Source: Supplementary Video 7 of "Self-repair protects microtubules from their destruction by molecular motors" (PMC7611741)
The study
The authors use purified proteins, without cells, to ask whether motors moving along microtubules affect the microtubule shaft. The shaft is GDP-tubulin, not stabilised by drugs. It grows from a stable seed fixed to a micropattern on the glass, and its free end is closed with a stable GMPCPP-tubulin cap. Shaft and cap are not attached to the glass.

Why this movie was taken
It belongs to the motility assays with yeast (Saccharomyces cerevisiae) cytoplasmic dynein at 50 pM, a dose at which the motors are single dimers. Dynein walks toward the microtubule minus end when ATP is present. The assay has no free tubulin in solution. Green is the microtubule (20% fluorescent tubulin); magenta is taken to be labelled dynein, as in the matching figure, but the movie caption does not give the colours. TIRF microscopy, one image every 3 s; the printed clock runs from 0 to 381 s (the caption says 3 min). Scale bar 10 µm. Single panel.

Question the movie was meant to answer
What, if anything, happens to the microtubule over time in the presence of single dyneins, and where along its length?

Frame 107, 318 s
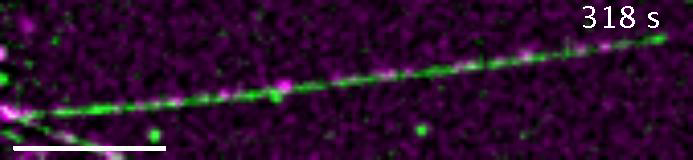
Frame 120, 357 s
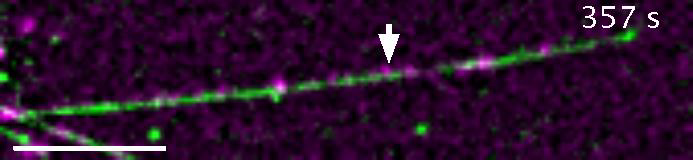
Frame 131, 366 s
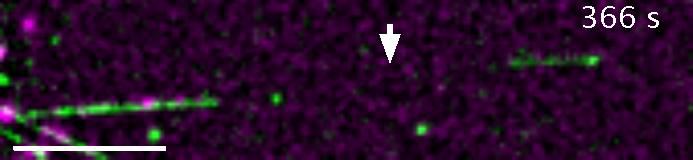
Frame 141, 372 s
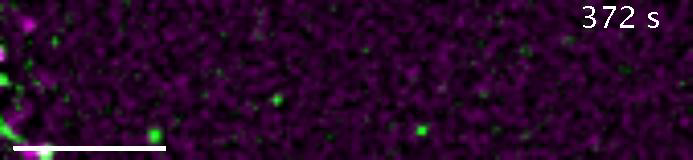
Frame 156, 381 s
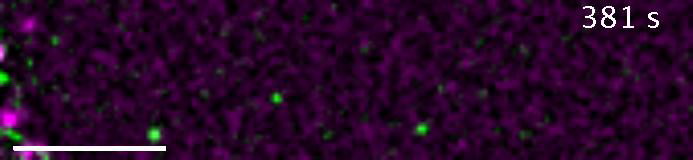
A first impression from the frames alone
The cap-side piece follows the retreating seed-side end at a nearly constant gap. Seen by eye on the sheets: from 357 to 360 s the seed-side end retreats about 2 µm. The cap, the cap-side piece and its bound dyneins move about 2 µm seedward as one body, so the gap stays near 1.5 µm. About 2 µm of seedward shift had already occurred by 357 s. The piece stays roughly in line, then parts, rotates and stops following by 363-366 s. The shift (about 0.6 µm/s) is faster than dynein walks here (0.2-0.3 µm/s), and a gap over 1 µm is too wide for one dimer to span, so simple towing by a walking motor fits poorly. Inference: a few sub-resolution protofilaments may still link the pieces, and GDP protofilaments released from the lattice could curl and shorten, reeling the piece in. Alternatively, motors could couple it to the shrinking end. The main rival is chance: a free rod this long could diffuse axially by about a micrometre in 3 s, and a crowding agent, if present, would keep it in line. Two steps in the same direction are weak evidence.

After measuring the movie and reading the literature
Broken microtubule piece briefly follows its shrinking partner
When one microtubule broke under walking dyneins, its free outer piece moved about 4 µm toward the anchored piece and, for a single 3-second step, kept a gap of about 1.5 µm behind the shrinking end; whether a thin strand still joined them or the piece drifted by chance cannot be told from one event.

What cannot be settled comes first: a link between the pieces cannot be tested in these movies, and the following is seen in one interval of one break.

After the shaft breaks, the outer, cap-bearing piece does move toward the seed: 1.7 µm by 357 s, 2.1 µm more by 360 s, then 0.6 µm, then it stops. Spots on the glass are still, and the outer edge earlier jittered by only 0.1 µm per frame. From 357 to 360 s the seed-side end retreats 2.1 µm while the gap goes from 1.6 to 1.5 µm. The piece's label pattern stays fixed to its cap, so it travelled as a rod and lost no measurable lattice.

Two things the first reader missed matter. Both new ends were slow in this step and fast afterwards (seed side 0.7 to about 2 µm/s, cap side zero to nearly 2 µm/s), as an incomplete break would give. And the dyneins do not match the green piece at 357 s: they lie 1 µm ahead of it, probably because the colours were exposed in turn while the piece moved.

For a link: in Video 4, panel 4, a thin gap with 15-40% of shaft signal lasts about 30 s with a still cap, then the cap shifts 2 µm seedward as the signal fades; other breaks hinge for seconds. The two main steps exceed all 15 other fragment steps (rms 0.64 µm, largest 1.34 µm).

Against it: the gap signal at 360 s (3-5% of shaft) is within what blur can give, and the excess at 357 s may be smear. Other pieces also drift seedward, four of four in Video 4, mostly pivoting, one with the gap beyond 6 µm. No clear constant-gap case repeats. A free rod in water could move this far, and the paper is inconsistent about thickener: Methods list methylcellulose, the Supplementary Fig. 3 legend omits it. Curling protofilaments pull over tens of nanometres, not 2 µm.

The source shows the event in Fig. 3C but describes only disassembly toward both ends; I found no account of fragment following. A persisting thin link (40%) is barely ahead of chance diffusion (38%). Active reeling is a guess. Many breaks imaged fast, with and without motors, would decide.

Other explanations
1. Free axial diffusion (about 38%). FOR: only two large steps. In water a 13 µm rod has D about 0.3 µm²/s, rms about 1.35 µm in 3 s (my estimate), so 2 µm is ordinary. Methods list 0.25% methylcellulose, 1500 cP grade, but the Supplementary Fig. 3 legend lists the Figure 3 motility buffer without it, so slowing by viscosity is uncertain. Gap signal at 360 s fits a complete break. Video 4 panel 4 keeps drifting seedward with the gap >6 µm. AGAINST: steps about 3 times the measured rms; matched gap and slow ends are unexplained coincidences.
2. Local flow or release of bend (about 14%). FOR: the piece is bent upward at 351-354 s and straighter at 360 s; all 4 tracked Video 4 pieces end seedward. AGAINST: straightening gives too little axial motion (inference); motion stops by 363-366 s; no flow tracer, so untested.
3. Motor towing (about 5%). AGAINST: the gap exceeds one dimer's reach; no dynein stands out in the gap core at 360 s; the paper finds 96% (83/86) of particles bleach in one or two steps, as single dimers would. Glass-bound minus-end motors would push the piece away from the seed. FOR: the gap core holds dynein signal at 357 s (73 against 14-36), and one dynein is near the cap-side broken edge at 360 s.
4. Imaging artefact (about 3%). Not drift. Repeated frames are slowed playback. The colour mismatch at 357 s is real.

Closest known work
PMC7611741 (source, opened): same event and other thin gaps and hinges before breaks; fragment motion not described in the parts read. PMC5515574 (opened): curling protofilaments at shrinking tips pull tethered beads, pulses often >60 nm; same proposed force, but a bead, not the other half of a broken microtubule, and some 30 times smaller in scale. PMC13159159 (opened): kinesin-driven buckling breaks microtubules at high curvature without free tubulin; no fragment following in the passages read. Search results only, not opened: PMC9799970 (working strokes of curling protofilaments), PMC13345139 and PMC10022682 (motor-made lattice damage). What is left as new: one observation of a fragment keeping pace with the opposite retreating end, with both ends slow meanwhile.

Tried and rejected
Stage drift (fixed spots stable). Shift through loss of cap or lattice (speckles stay registered). Dyneins as co-moving fiducials (fail by 1 µm at 357 s). Gap signal as proof of a link (blur model: not at 360 s). An earlier hand-picked pool of ten steps (rms 0.47 µm) was replaced by all 15 consecutive steps (rms 0.64 µm), which weakens the case against diffusion. Automatic seed-end detection at 363-369 s failed on label gaps, and the a check piece ends were contaminated by the arrow and fixed spots; line profiles of a check and piece lengths of a check used. Cap arc lengths at 351 and 354 s are less sure because the cap touches the clock. Video 4 panels 1 and 5 left out of fragment statistics (multiple breaks or folding).

